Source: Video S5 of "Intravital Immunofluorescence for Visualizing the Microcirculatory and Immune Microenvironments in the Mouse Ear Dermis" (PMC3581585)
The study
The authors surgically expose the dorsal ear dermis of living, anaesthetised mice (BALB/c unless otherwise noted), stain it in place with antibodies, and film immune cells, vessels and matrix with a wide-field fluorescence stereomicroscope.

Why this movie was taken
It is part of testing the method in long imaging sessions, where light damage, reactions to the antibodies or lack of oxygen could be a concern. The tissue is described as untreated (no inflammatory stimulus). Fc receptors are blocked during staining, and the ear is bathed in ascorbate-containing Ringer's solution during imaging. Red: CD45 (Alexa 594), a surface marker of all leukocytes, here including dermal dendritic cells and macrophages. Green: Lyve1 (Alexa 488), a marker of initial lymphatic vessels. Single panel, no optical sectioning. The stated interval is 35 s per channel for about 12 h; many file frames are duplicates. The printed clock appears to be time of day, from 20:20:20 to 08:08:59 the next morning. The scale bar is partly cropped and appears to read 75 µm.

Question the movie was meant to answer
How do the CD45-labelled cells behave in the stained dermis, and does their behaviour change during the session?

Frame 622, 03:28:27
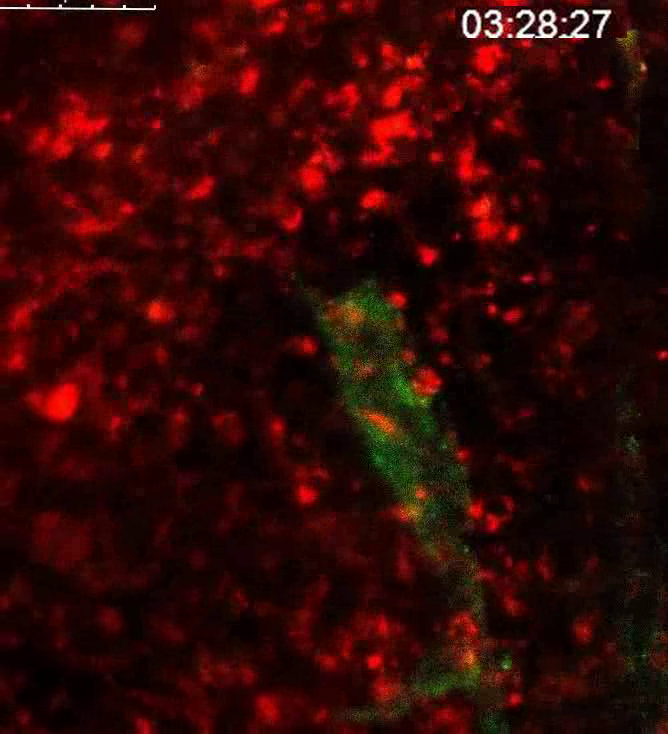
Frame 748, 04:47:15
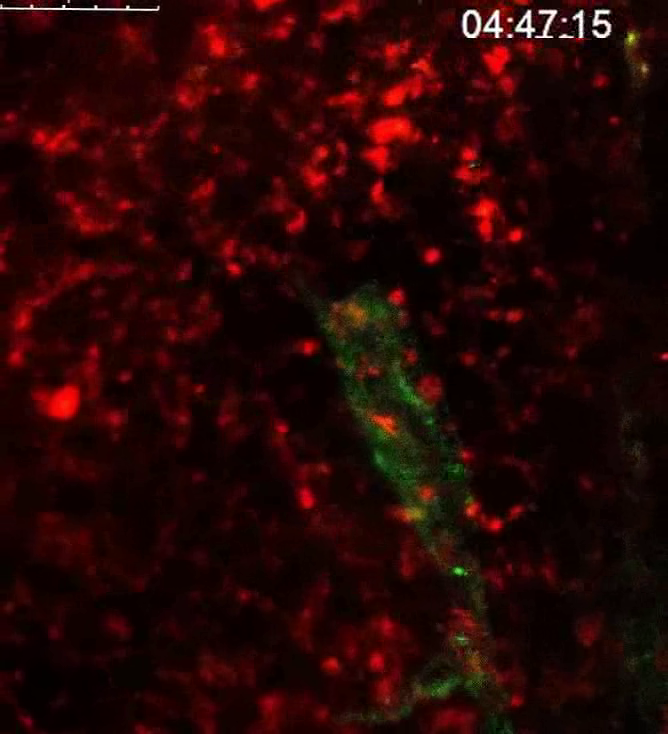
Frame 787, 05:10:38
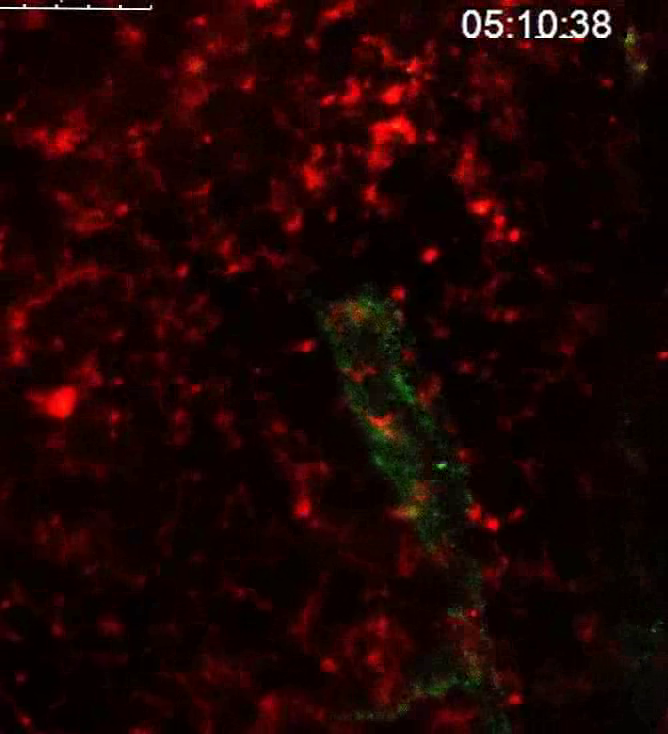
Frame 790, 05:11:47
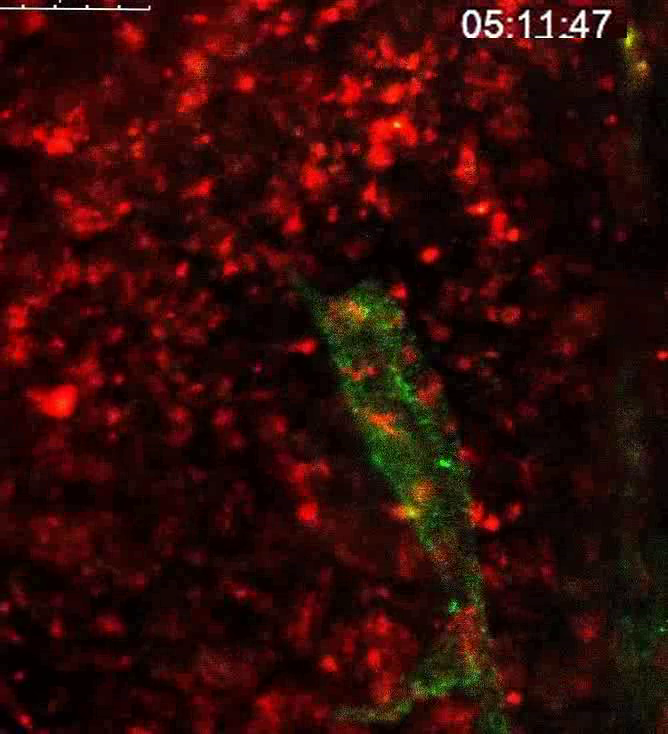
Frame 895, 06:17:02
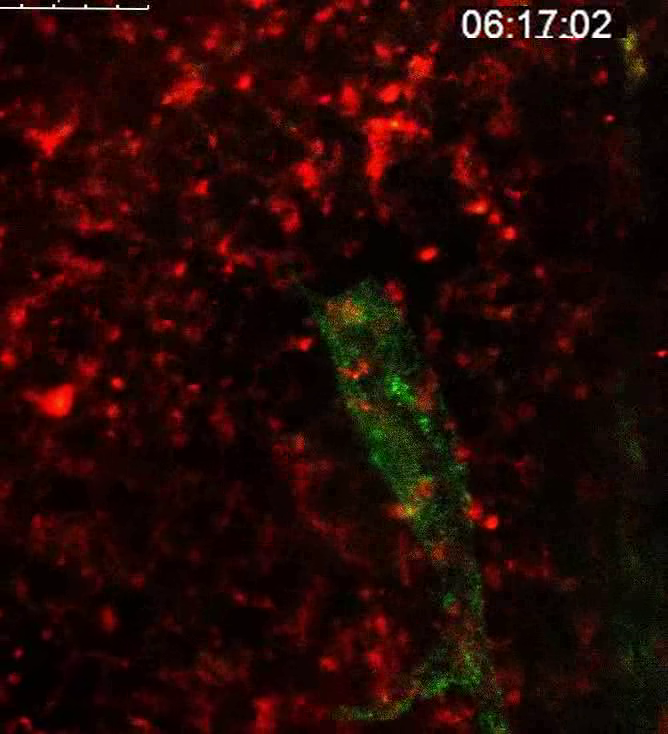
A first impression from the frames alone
A Lyve1-bright, CD45-poor body makes a round trip along the initial lymphatic, with pauses and reversals. Seen, as tracked in the notes: from 03:30 to 05:19 a bright body descends, rests for about ten minutes, reverses, and climbs about 50 µm in ten minutes, while CD45-positive neighbours stay in place. Similar runs occur at 22:58-23:06, after 01:30 and at 07:28. Established: leukocytes crawl and patrol in lymphatic capillaries. Inference: this looks like an active cell. It is unusual that it is marked by the lymphatic antibody rather than by the pan-leukocyte antibody. It could be a phagocyte that has taken up Lyve1-antibody complexes from the endothelium, a Lyve1-positive macrophage whose CD45 is masked or poorly stained, or debris in oscillating lymph.

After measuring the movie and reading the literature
Roaming bright spots carry the lymphatic stain
Small spots bright in the lymphatic-vessel stain, with no measurable white-cell stain, wander back and forth over a living lymphatic, and similar spots wander in the tissue beside it, so crawling cells that carry the dye are more likely than debris sloshing in lymph, although no cell outline was seen.

Untested first: nothing here shows a nucleus, a membrane, the source of the label, or whether a body is inside the lymphatic. Those need sectioning, markers, beads or antibody controls. What can be shown is movement.

The movement is real. In a kymograph along the lymphatic, the wall and most CD45 cells make straight lines while bright green spots travel up and down. Two bodies were tracked. The upper one descends, rests three times for about 7-11 minutes, reverses, and climbs about 53 µm in 9 minutes. Its track is secure at frames 663-789; before and after, links jump, so one body making the complete trip is likely but unproven.

The bodies have no measurable CD45. A red rise at the core is matched by an equal or larger rise in blue, where there was no dye. The same video leak prevents excluding weak CD45.

Are they cells or debris in lymph? The one pair tested showed no significant coupling, but correlations were positive at every lag (0.17 to 0.40) and both rose at frames 770-805. This test alone cannot decide. Stronger evidence is outside the vessel. The motion map shows three trails beyond the outline, and both of those checked hold up: one spot lies just outside the right wall in two periods and is later on the vessel; another wanders in the left dermis, meets the wall and leaves. An unstained branch beneath them is not excluded. Still, 79% of detections lie over the brightest green area.

Repeats are few: one of three movies analysed. In S13, three of three selected regions show Lyve1-bright winding trails, but that tissue received transferred cells, and the spots' green was above local background, so they may not be host cells. S6 shows only straight, smooth paths over 18 minutes. S10 was inconclusive; S11 was not analysed.

I think motile cells carrying Lyve1-antibody label are most likely, about 70%. Uptake of the label is only inferred: the paper's Fig 2 shows antibody complexes labelling immune cells without Fc block. The spot, about 4 µm with no tail, is small for a leukocyte and may be cargo.

The paper uses this movie for mostly immotile CD45 cells and does not mention these bodies. Leukocytes that crawl, pause and reverse in lymphatics are known at similar speeds (PMC5347029; PMC6440485). What remains is roaming spots marked by the lymphatic antibody itself: a caution for live Lyve1 staining and a modest new case of a known behaviour.

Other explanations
1. Debris or antibody aggregates in oscillating lymph (about 15%). For: small, round, CD45-poor; r positive and up to 0.40; shared rise at f770-805. Against: shifted-control p 0.31-0.50, opposite signs in 45-54% of intervals, long rests, and winding trails outside the Lyve1 outline. An unstained lymphatic branch under the outside trails is not excluded; the paper says Lyve1 staining is discontinuous (Fig S3b legend).
2. Lyve1+ macrophages with their own Lyve1 (about 8%). For: such cells exist (a check abstracts). Against: compact, mobile, no red excess; the paper found its transferred macrophages immotile.
3. CD45+ leukocyte with masked, weak or compressed-away CD45: not excluded, compatible with the best explanation.
4. Cargo moving within endothelium (about 4%). Against: U moves >50 µm and spots lie outside the outline.
5. Drift, display or codec artefact (about 3%). Against: walls and CD45 cells are static in the same kymograph. The codec does make the pale cores and the false red.

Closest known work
Nearest, opened: PMC5347029. Neutrophils in TNF/CFA-inflamed cremaster lymphatics, with anti-LYVE-1 given in vivo, crawl on the luminal side at 4.3-5.8 µm/min, about a third against flow, meandering after TNF blockade. Same: vessel type, speed order, reversals. Differs: LysM-GFP identifies the cells; no label-carrying cells in the passages read.
Opened: PMC6440485. DCs in ear-skin lymphatic capillaries patrol and arrest, about 75% intermittently; T cells also. Same: tissue, pause-and-go. Differs: reporter cells, inflamed or transferred.
Abstract openings only: PMC8161367, PMC6426755, PMC3856852, PMC3197633, PMC8008951.
What is left as new: mobile spots marked by the lymphatic antibody itself, without measurable CD45. Two searches found no such report; that is a limited search.

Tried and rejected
Red signal at the body core looked like CD45; blue rose as much with no blue dye, so rejected as evidence. An 'exit' from the lymphatic at f939-957 was rejected: a spot was on the same tissue side shortly before, so edge contact fits. Continuous two-hour residence of L outside the wall was rejected: it is seen in two periods, faint between. Motion-aligned averages gave no polarity. The flow-coupling test used one pair and has low power. The S13 finder takes the brightest spot in a region, so its jumps mean identities are not proven.

